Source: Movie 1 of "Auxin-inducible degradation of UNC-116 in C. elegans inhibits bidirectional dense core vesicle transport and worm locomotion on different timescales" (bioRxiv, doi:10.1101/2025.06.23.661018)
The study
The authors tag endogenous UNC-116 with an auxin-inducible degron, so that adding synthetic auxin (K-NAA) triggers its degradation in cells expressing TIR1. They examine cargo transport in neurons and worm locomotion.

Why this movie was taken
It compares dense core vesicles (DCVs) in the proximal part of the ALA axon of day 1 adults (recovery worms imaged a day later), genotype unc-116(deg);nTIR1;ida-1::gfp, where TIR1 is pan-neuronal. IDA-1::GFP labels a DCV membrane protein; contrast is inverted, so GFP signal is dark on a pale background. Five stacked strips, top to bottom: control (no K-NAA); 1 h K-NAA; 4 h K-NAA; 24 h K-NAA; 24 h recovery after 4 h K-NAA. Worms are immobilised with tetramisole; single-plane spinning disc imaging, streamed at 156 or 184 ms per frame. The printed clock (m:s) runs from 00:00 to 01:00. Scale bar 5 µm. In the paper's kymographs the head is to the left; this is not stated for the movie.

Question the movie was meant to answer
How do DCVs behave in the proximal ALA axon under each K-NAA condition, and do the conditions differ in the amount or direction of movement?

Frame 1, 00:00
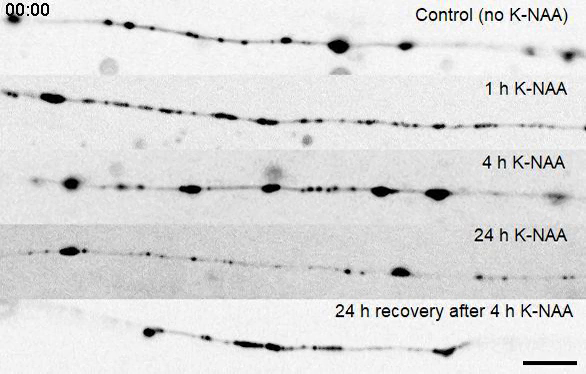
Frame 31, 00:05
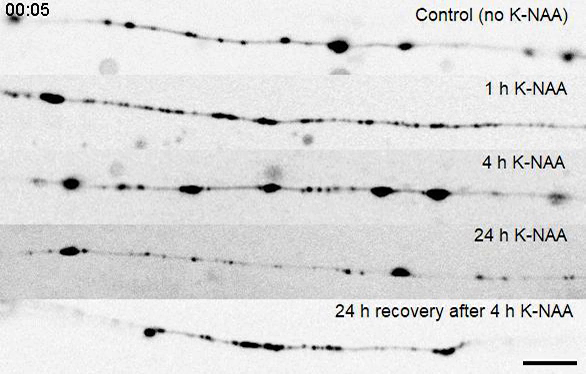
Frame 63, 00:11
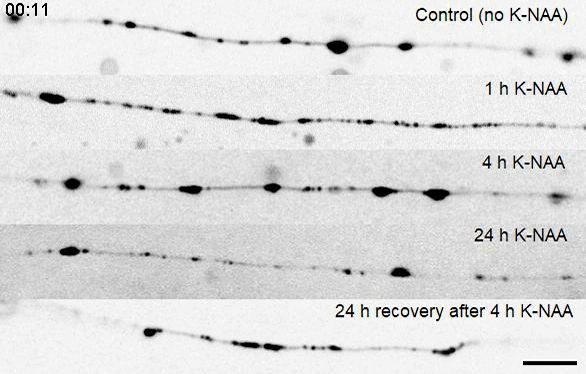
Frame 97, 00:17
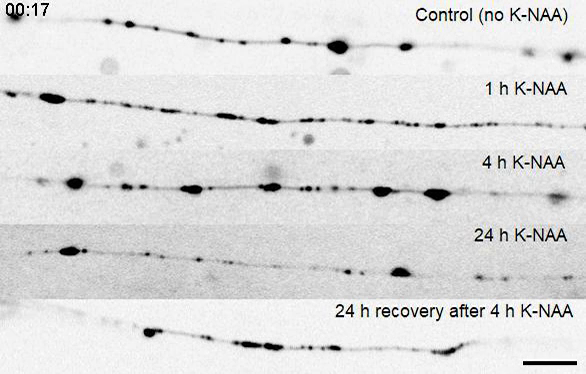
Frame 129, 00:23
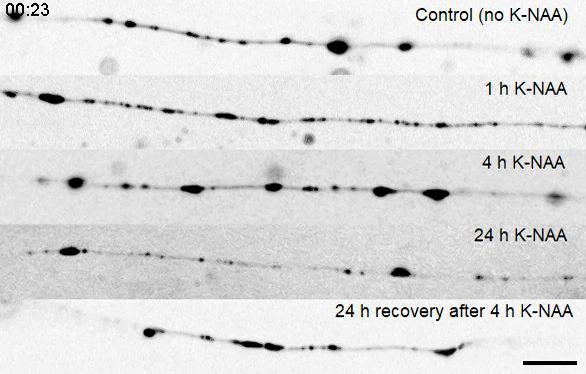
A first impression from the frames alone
A row of separate DCV puncta slowly collapses into one fixed spot. At the start about four puncta line the headward part of this row, with two more further tailward. By about frame 170 to 179 the four are replaced by one compact spot near the headward end of their original span, and it keeps that place to the end. The two tailward puncta stay where they were, only fainter. Some of the row therefore seems to shift about 1 to 1.5 µm headward over tens of seconds, far slower than a dynein run. Possible causes are weak or opposed motor pulling, vesicle-vesicle tethering, sliding or shrinkage of a short microtubule, or departure of the tailward members plus defocus. Counts of fast runs miss this slow mode.

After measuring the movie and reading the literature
Two resting vesicle spots drift together
In one worm axon depleted of kinesin-1, one of six nearly still vesicle spots crept about half a micrometre in 30 seconds and joined its neighbour, while other spots in the row stayed, jittered or moved the other way, so the row did not collapse into one spot.

The 4 h axon carries six small IDA-1::GFP puncta between two large stores. One of the six makes a lasting joining with the fixed spot; the first reader described four.

What is seen. The third punctum creeps headward in small steps by 0.47 µm over about 30 s (f1-168), then within 1-2 s touches its brighter neighbour and cannot be resolved from it after f173. The spot left behind is brighter than either original. Across the event, however, the summed signal falls 11-13%, and by a further 9% at f225 when the joined spot tightens. Saturated pixels roughly double, which hides signal, so I cannot show full conservation; but no fast track leaves and no neighbouring region brightens. Nearby stores drift about 1 px the opposite way.

The rest of the row did not collapse. The fourth punctum faded and moved tailward, and was lost beside the fifth. The first slipped in and out of the bright spot and was visible again at the end. At f138-142 a vesicle made a fast tailward run, about 2.3 µm/s, from the fifth to the sixth punctum, which brightened by about half. The reader's refuting test is thus met for part of the tailward group and fails for the punctum that joined.

What is untested. The cause. There is no microtubule marker or dynein perturbation. Net shifts of at least 0.35 µm in about 24 s were made by 18 of 83 long-lived puncta across the five strips, including 2 of 13 in control but 0 of 12 in recovery. A random walk with this punctum's own short-lag spread gives a shift this large with p = 0.13; near the strip's typical spread p is about 0.04. Wandering is therefore sufficient but not proven, and a weak headward bias stays open. Against calling it ordinary everywhere, my joining rule found events only in treated strips: 5 at 1 h, 1 at 4 h, 1 at 24 h, none in control or recovery. With one worm per strip and the 1 h axon far more crowded, that is no evidence for a kinesin-1 effect.

The source paper sorts DCVs as motile or stationary, and its cited pipeline would class such creep as stationary (inference). This leaves its conclusion about fast transport untouched. Its kymographs show similar wavering lines in untreated worms. The nearest paper I opened, from the same laboratory, already reports resting clusters that stop and release DCVs, and slow hesitant movement in a kinesin-1 mutant. What remains is one slow approach in one axon. Unsaturated raw data from the 12-15 worms per condition would decide it.

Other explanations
1. Weak dynein pull or opposed motors (about 15-20%). For: C's headward bias, MSD faster than linear. Against: D, E and F go tailward meanwhile. Not testable here.
2. Tethering or a local trap at B (about 15%, possibly on top of wandering). For: the pair stays together and tightens, A keeps returning. Against: A comes back out; a narrow axon makes meetings likely.
3. Departure plus defocus (about 10% for part of C; substantial for D/E). For: signal falls 11-13% across the event and 9% at f225; one tailward run from E is shown. Against: joining is visible frame by frame, no fast track leaves and no neighbour gains.
4. Microtubule sliding or shrinkage (about 3%). Against: A and B do not share C's shift and others go the opposite way. Untested; the published version could not see growing microtubule ends in ALA.
5. Sample drift or frame artefact (about 1%): nearby stores move ~1 px the opposite way.

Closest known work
Nearest: PMC11423817 (opened; same laboratory, neuron and marker). Same: moving DCVs stop at or pass stationary clusters, clusters shed DCVs either way, and unc-116(rf) DCVs move slowly and hesitantly (0.67/0.63 µm/s). Left as new: one resting punctum reaching a cluster by ~0.02 µm/s creep.
PMC13070256 (opened by keyword): published version; motile or stationary only.
PMC11868511 (opened by keyword): ALA DCV runs up to 6 s with frequent immobilisation; no analysis of resting puncta in the passages read.
PMC3554613 (opened by keyword): DCVs scored mobile only above 0.1 µm/s, so slower creep is discarded.
PMC7873188 (opened by keyword): vesicle precursors pause at microtubule ends; stalled ones excluded.
PMC6823667 (abstract only): review of crowding in axons.

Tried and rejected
A three-Gaussian fit was unstable because peaks saturate; peak positions and boxes were used instead. The first crop missed the row. Duplicate frames and whole-sample drift were rejected as causes of C's shift; bleaching has no clean control. Condition comparisons of slow shifts and joinings are not interpretable: one worm per strip, unequal density and contrast, linking errors in the 1 h strip. My first draft gave only the -4% change for B+C; the tighter test gives -13% and is now reported.

